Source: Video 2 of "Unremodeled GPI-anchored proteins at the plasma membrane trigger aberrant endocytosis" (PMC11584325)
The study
The authors use budding yeast (Saccharomyces cerevisiae) to ask what happens when the lipid anchor of GPI-anchored proteins is not fully remodeled. In the IPEM2 strain, GPI7 is driven by a galactose promoter and TED1 and DCR2 are deleted. Grown in galactose/raffinose (IPEM2-GR), it adds phosphoethanolamine to mannose 2 of the anchor and cannot remove it.

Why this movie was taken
To compare dye uptake in two strains side by side. Equal numbers of IPEM2-GR and wild-type cells were mixed, labeled with FM 4-64 on ice, washed, and imaged live on a confocal microscope in synthetic medium with glucose at 25°C. Only wild-type cells carry Vph1-mNeon (green, a vacuole membrane protein), so cells without green are IPEM2-GR. FM 4-64 (red) is a membrane dye applied from outside that follows internalised membrane. Panels: left green, middle red, right merge. The printed clock runs 00:00 to 02:40, read as hours:minutes (the text says 160 min). Scale bar 3 µm.

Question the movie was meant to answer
How do the uptake and later distribution of FM 4-64 over time compare between the two strains?

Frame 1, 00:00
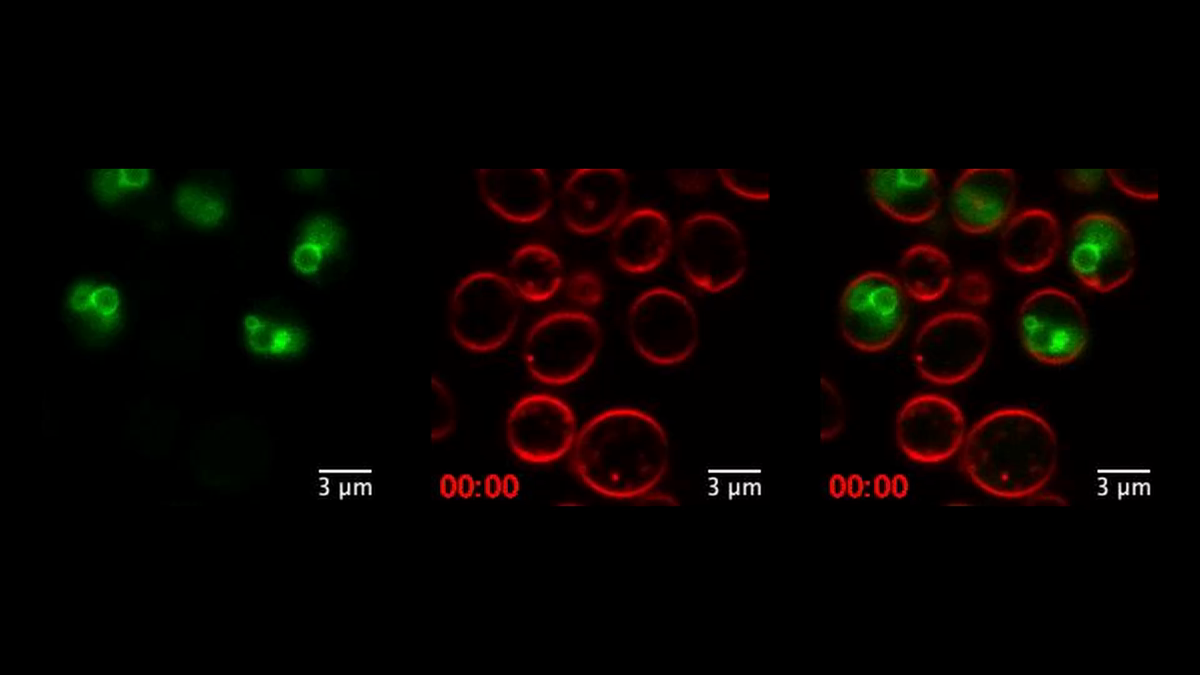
Two yeast strains start here from the same point: FM 4-64 sits mainly in the plasma membrane, and little has been internalised. The dye inserts into the outer leaflet and cannot readily cross the bilayer, so it normally enters only by endocytosis. In wild-type yeast, actin-driven endocytic vesicles carry it to endosomes, from which some returns to the surface and the rest reaches the vacuole membrane, usually within about an hour at this temperature. Cold labeling holds that traffic back, so warming starts a pulse-chase.

The IPEM2-GR cells test whether phosphoethanolamine left on mannose 2 of GPI anchors, normally removed by Ted1 (PMC8445438) and impossible to remove in this strain, alters this route. Glucose should now repress GPI7, but anchors already modified probably persist.

Cells of both strains show a dye rim. In wild-type cells, Vph1-mNeon outlines round vacuoles whose membranes carry no evident FM 4-64, so the dye has not reached the end of the pathway. Several IPEM2-GR cells already hold a few puncta at or beneath the surface, probably early endocytic structures formed during handling. The strains do not start equally loaded: rims of four well-focused IPEM2-GR cells average about 1.8 times the displayed brightness of three wild-type rims. Surface clearance therefore has to be judged against each cell's own starting rim.

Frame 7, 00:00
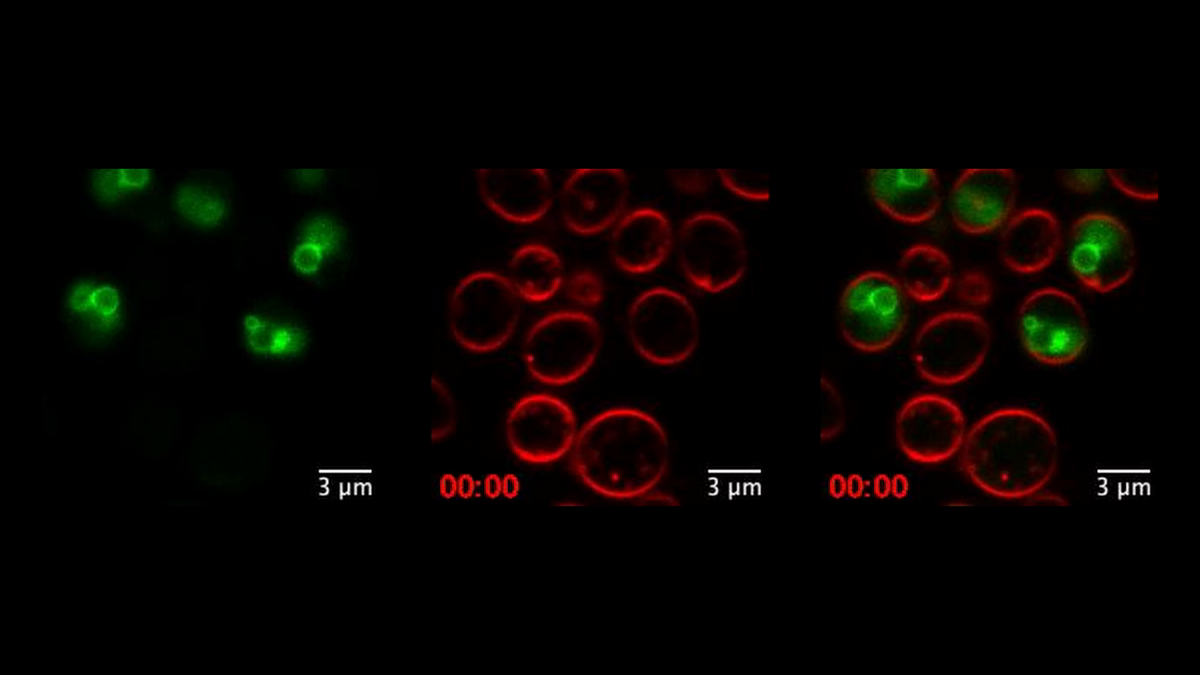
Neither strain has moved its dye: the clock still reads 00:00, and every rim, punctum and vacuole is where it was. This is the same time point held on screen, so the stillness says nothing about the rate of endocytosis in either strain. Live endocytic puncta would be expected to shift or fade within seconds to minutes.

The baseline does need one refinement, because early internal dye is not confined to IPEM2-GR cells. One wild-type cell, identified by its Vph1-mNeon signal, has a faint FM 4-64 spot inside, and another has a bright patch at its cortex. Both strains had therefore probably begun a little uptake before imaging, although puncta look more numerous in some IPEM2-GR cells. The wild-type vacuole membranes marked by Vph1-mNeon still lack evident dye, so the useful comparison remains how quickly each strain clears its rim and delivers dye inward.

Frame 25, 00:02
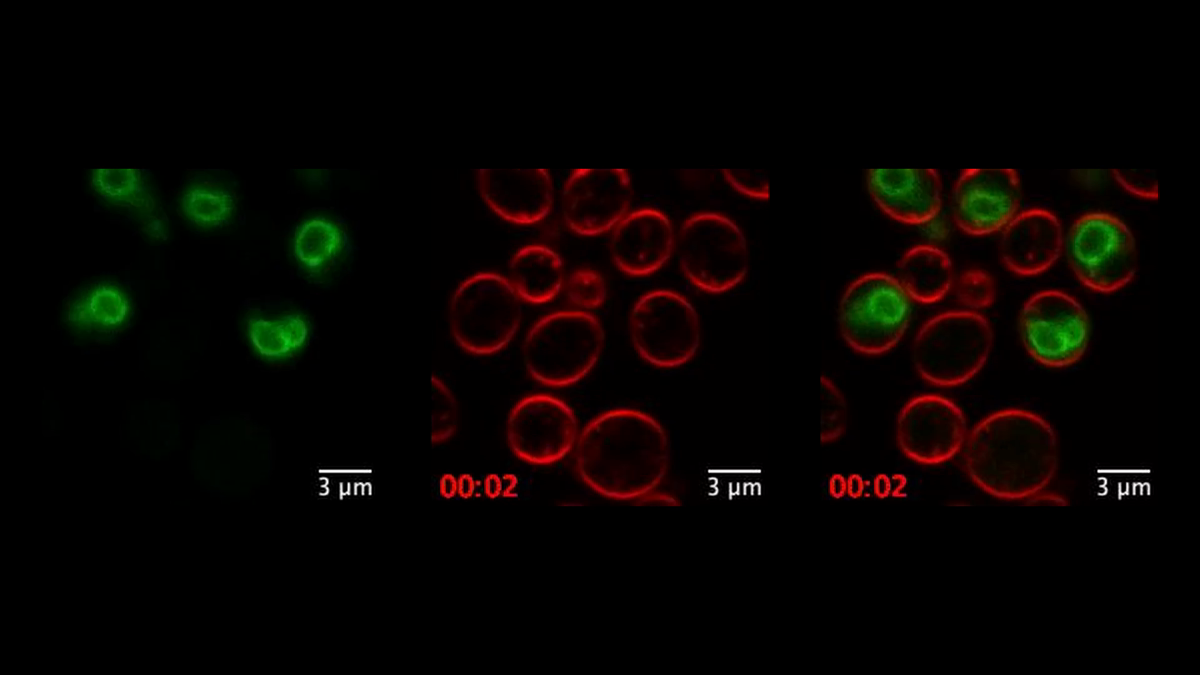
Both strains still keep most of their FM 4-64 at the plasma membrane after two minutes, while the small internal dye pool is changing place. Among IPEM2-GR cells, one has lost its bright cortical spot, the largest has lost most of its puncta, and another shows a new spot inside. In wild-type cells, the earlier internal spot and cortical patch are also gone or much weaker. This fits mobile endocytic vesicles and early endosomes, which in yeast move or turn over within seconds to minutes, so a lost punctum need not mean its dye was delivered or recycled.

Wild-type vacuoles marked by Vph1-mNeon now appear as larger or adjoining lobes. Because most changed together, a small focal shift probably contributes more than vacuole fusion, and it could also hide or reveal puncta. Vacuole membranes still carry no clear FM 4-64, and the persistent rims show no obvious strain difference in clearance yet.

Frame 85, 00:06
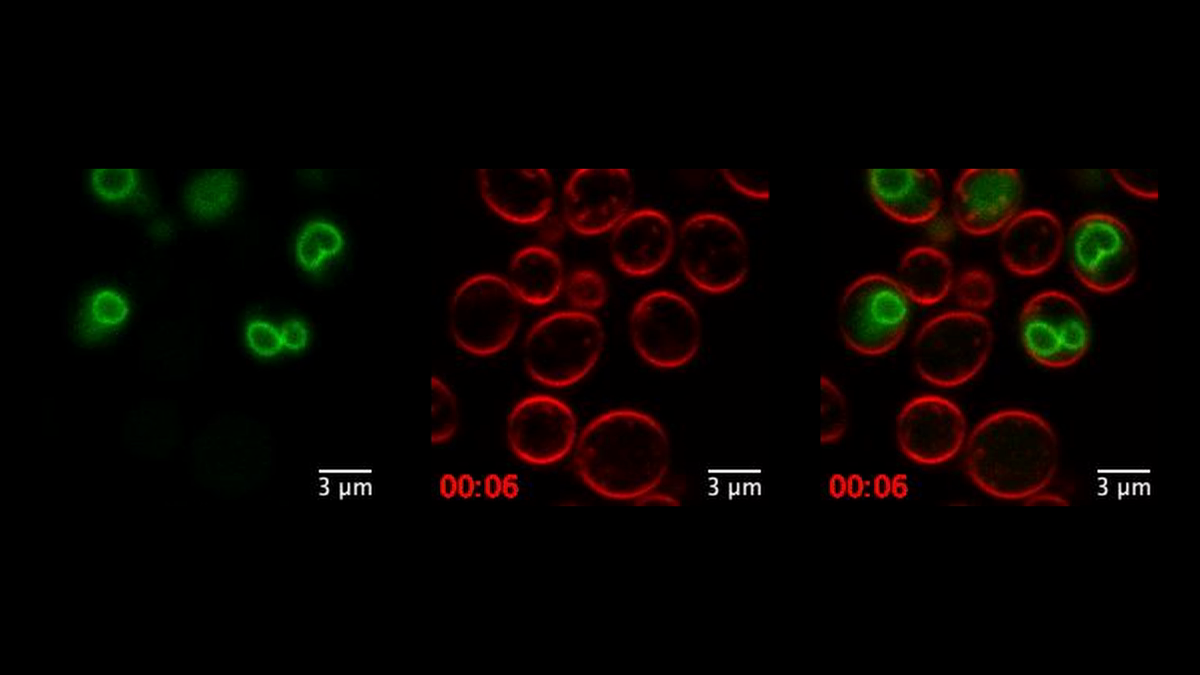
Endocytosis is now visible in both strains, with FM 4-64 in small structures inside the cells but most of it still in the plasma membrane. At six minutes, two wild-type cells identified by Vph1-mNeon show more spots at and beneath the surface than at two minutes, and several IPEM2-GR cells keep or shift theirs. These are probably endocytic vesicles and early endosomes. The earlier impression of more puncta in IPEM2-GR cells is therefore weaker, and neither strain has clearly moved ahead in clearing its rim.

Wild-type vacuoles still carry no evident dye on their Vph1-mNeon membranes, so the label has not detectably reached them. One vacuole pair resolves into two lobes touching at a narrow contact, another vacuole becomes indented, and a third loses its outline to a diffuse disc, probably because the focal plane grazes its cap. Since these changes differ between cells, vacuole movement or reshaping probably contributes alongside focus. Nothing here demonstrates fusion or fission.

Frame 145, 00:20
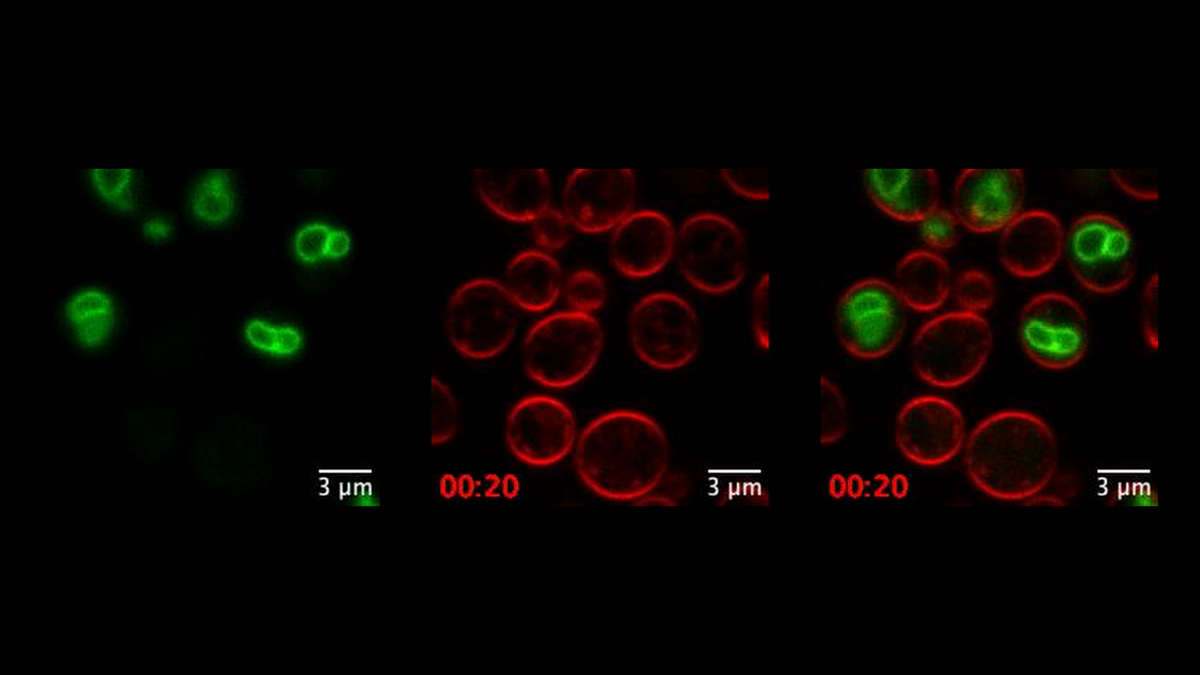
Wild-type cells now show the first hint of FM 4-64 on the vacuole membrane. At 20 minutes, faint dye lines in two of them follow Vph1-mNeon outlines, one along the boundary between two touching lobes, and they match better than chance alignment would, which was not so in most cells during the first minutes. The outlines are incomplete, so delivery is only beginning. Part of this dye may sit in prevacuolar endosomes, which in yeast are typically attached to the vacuole (PMC7338053).

Surface clearance does not yet separate the strains. Wild-type rims look thinner and dimmer than IPEM2-GR rims mainly because they started with less dye: they are about 12% below their own early level, while IPEM2-GR rims range from 12% below to about 20% above theirs. IPEM2-GR cells hold only sparse internal spots, yet dye inside relative to dye at the rim is similar in the two strains.

Wild-type vacuoles also show new lobes. One now has two lobes sharing a boundary, where blur beside the first lobe had suggested a second out of focus, so this need not be fission. A small Vph1-positive cell or bud sharpens along with its dye rim, which also fits a focal shift.

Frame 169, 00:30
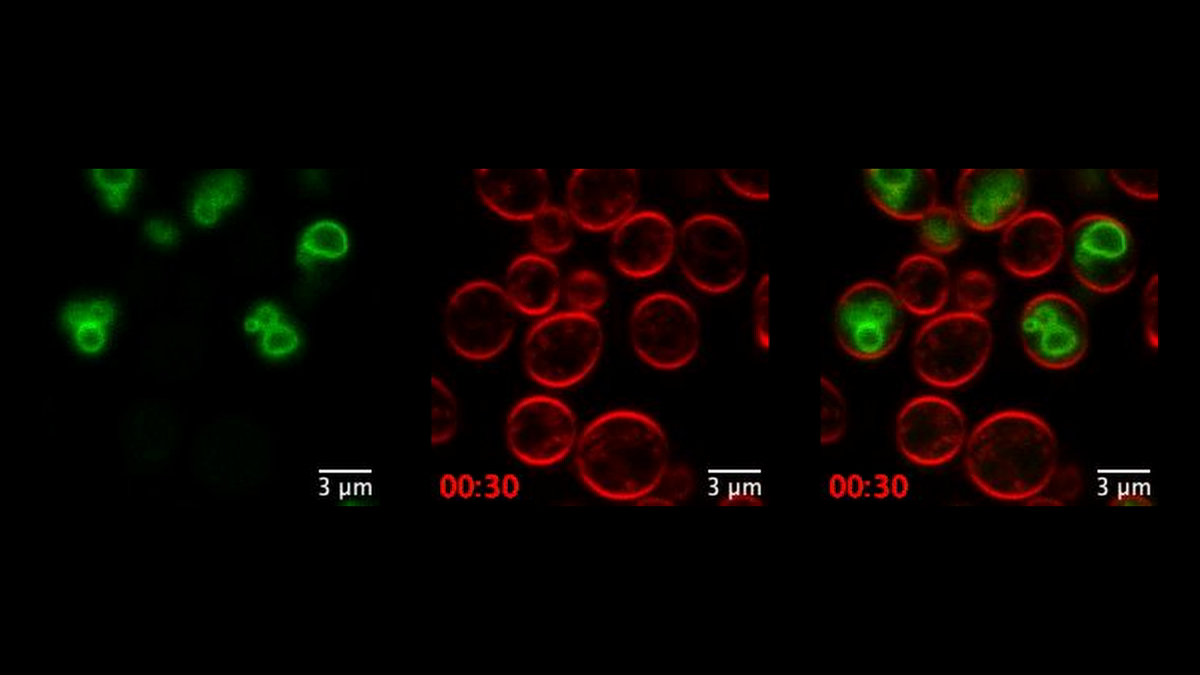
IPEM2-GR cells are still internalising membrane, so their strong rims do not mean endocytosis has stopped. By 30 minutes several hold more FM 4-64 puncta beneath the surface and deeper inside, including the oval cell and a neighbouring round one, yet their rims stay bright and continuous. Endosomal dye is probably building up.

Rims brighten in both strains since 20 minutes, by roughly 20% on average. A washed-out dye should not return to the surface in nearly all cells at once, so focus probably contributes, and single-time differences in rim brightness say little about clearance. In the wild-type cell whose Vph1-mNeon cluster holds one sharp round lobe, very faint dye lines now coincide with the vacuole outline, but no ring is complete, so delivery there is still at its start.

Wild-type vacuoles are clearly mobile. One pair of lobes has become a cluster with smaller round lobes, and another pair now appears as one large lobe with a blurred extension. Rotation through the focal plane could explain both, as could fission or fusion.

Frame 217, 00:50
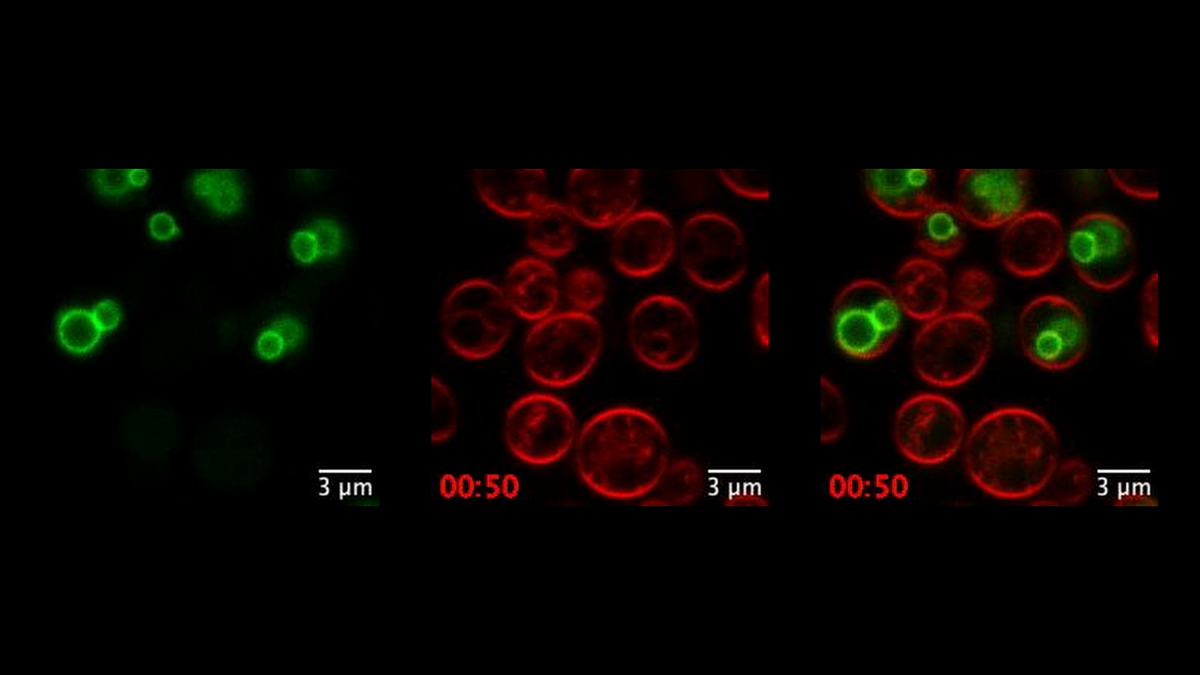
Wild-type cells are now delivering FM 4-64 to the vacuole. By 50 minutes, dye outlines in at least three of them follow the Vph1-mNeon membrane: a nearly complete outline in the cell with one large and one small lobe, a ring in the small cell that came into focus around 40 minutes, and arcs in a third. At 40 minutes these outlines were fainter or incomplete.

Delivery does not depend on a visible emptying of the surface. Wild-type rims are dimmer than IPEM2-GR rims, but they began that way: they still hold about 90% of their early brightness, and IPEM2-GR rims about 90 to 120% of theirs. Most dye in both strains is therefore still at the plasma membrane.

IPEM2-GR cells are also accumulating internal dye. One round cell went from scattered spots at 40 minutes to a bright, elongated internal patch, and a smaller one shows arcs that could be endosomal or vacuolar; without Vph1 in this strain, that cannot be settled from this movie. Uptake is active in both strains.

Wild-type vacuoles keep changing lobes, with focus again a likely contributor.

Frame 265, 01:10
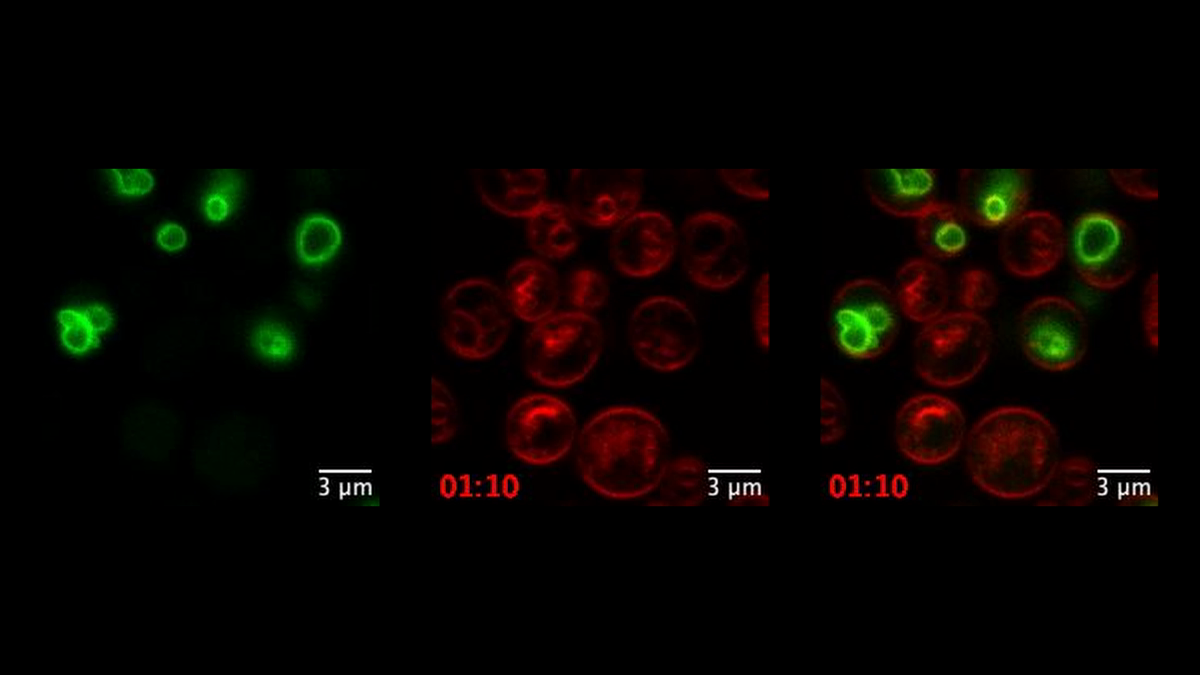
FM 4-64 has now reached the vacuole membrane in every wild-type cell that can be followed. By 70 minutes, complete dye rings coincide with Vph1-mNeon around the small vacuoles of two cells, arcs follow the clustered lobes of another, and dye and Vph1-mNeon agree well in the three others, making delivery more secure than at 50 minutes.

IPEM2-GR cells are also moving much more dye inward. The oval cell, nearly empty inside at 50 minutes, gains a faint cluster by 60 and a bright, irregular patch by 70, while the round cell's inner dye becomes a strong crescent. These could be clustered endosomes or parts of vacuole membranes; if endosomal, they would suggest a delay after internalisation, but no vacuole marker tests that.

Rims dim in both strains between 60 and 70 minutes, by about 40% in each, so this step says nothing about which strain clears its surface faster. A sudden, equal loss points to focus or imaging conditions more than to endocytosis. One wild-type vacuole changes from two lobes at 50 minutes to a single large outline, which could be fusion or rotation into focus.

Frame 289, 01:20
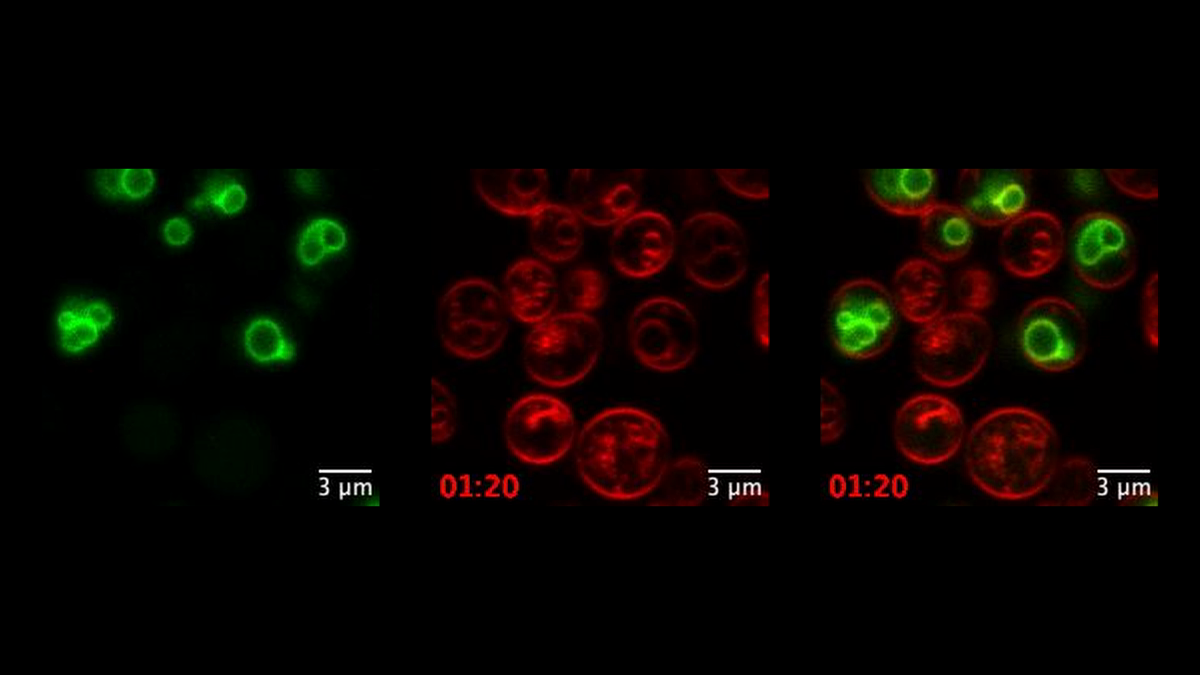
Wild-type cells keep FM 4-64 on the vacuole membrane as the vacuoles move. One vacuole that was a diffuse Vph1-mNeon disc at 70 minutes is now a sharp ring with a small side lobe, and a complete dye ring matches it. Coming into focus explains the new outline, and the match makes the label in that cell unmistakable.

IPEM2-GR cells hold much of their internal dye in irregular clusters and short arcs. The largest cell's haze resolves into bright patches, the oval cell's patch becomes granular, and a round cell shows small curved profiles. Clustered endosomes or fragmented vacuoles could both look like this, but fragmented vacuole is the better-supported reading: in a z-stack of an FM 4-64-labeled IPEM2-GR cell released with this study, which its authors describe as fragmented vacuoles, the dye outlines a bunch of small adjoining rings and arcs. Some of this dye may therefore have travelled the full route.

Rims brighten again by the same proportion, nearly 40%, in both strains, so the dip at 70 minutes was mostly reversible and not lasting clearance. The wild-type vacuole that seemed to become single shows two lobes again, making rotation likelier than lasting fusion.

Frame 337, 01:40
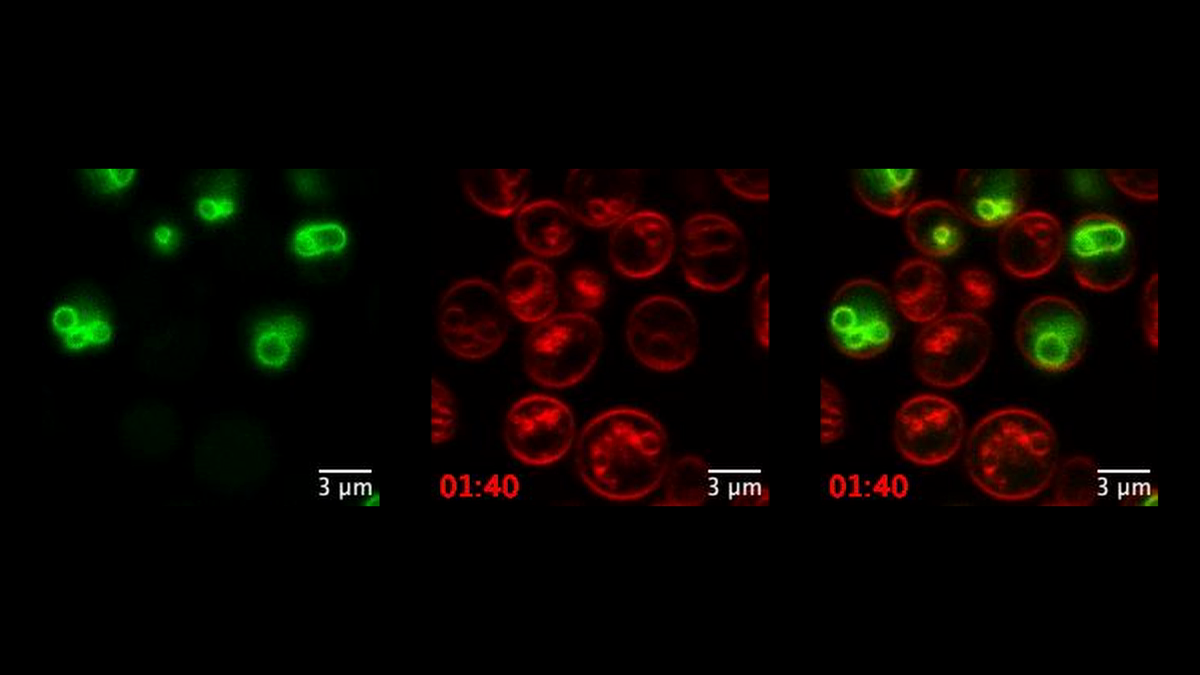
IPEM2-GR cells keep concentrating internalised FM 4-64 in compact, uneven compartments, while wild-type cells hold theirs mainly on vacuole membranes. In the round IPEM2-GR cell, the crescent persists at 90 minutes, then appears by 100 as bright spots and small curved profiles. The oval cell's granular patch becomes denser, and the largest cell gathers bright spots around a dark interior, with a dye ring about 1 µm across near its edge. A ring that wide suits a small vacuole lobe better than an ordinary endosome, so dye is probably reaching vacuole membrane here too; swollen or clustered endosomes remain possible.

In wild-type cells, dye lines follow both sides of an elongated Vph1-mNeon vacuole and outline clustered lobes elsewhere. One vacuole's dye ring weakens as its Vph1-mNeon outline blurs, probably through focus or movement rather than dye loss.

Rims keep roughly 65 to 95% of their early brightness in both strains, with the ranges overlapping. Internal distribution now separates the strains better than surface brightness does.

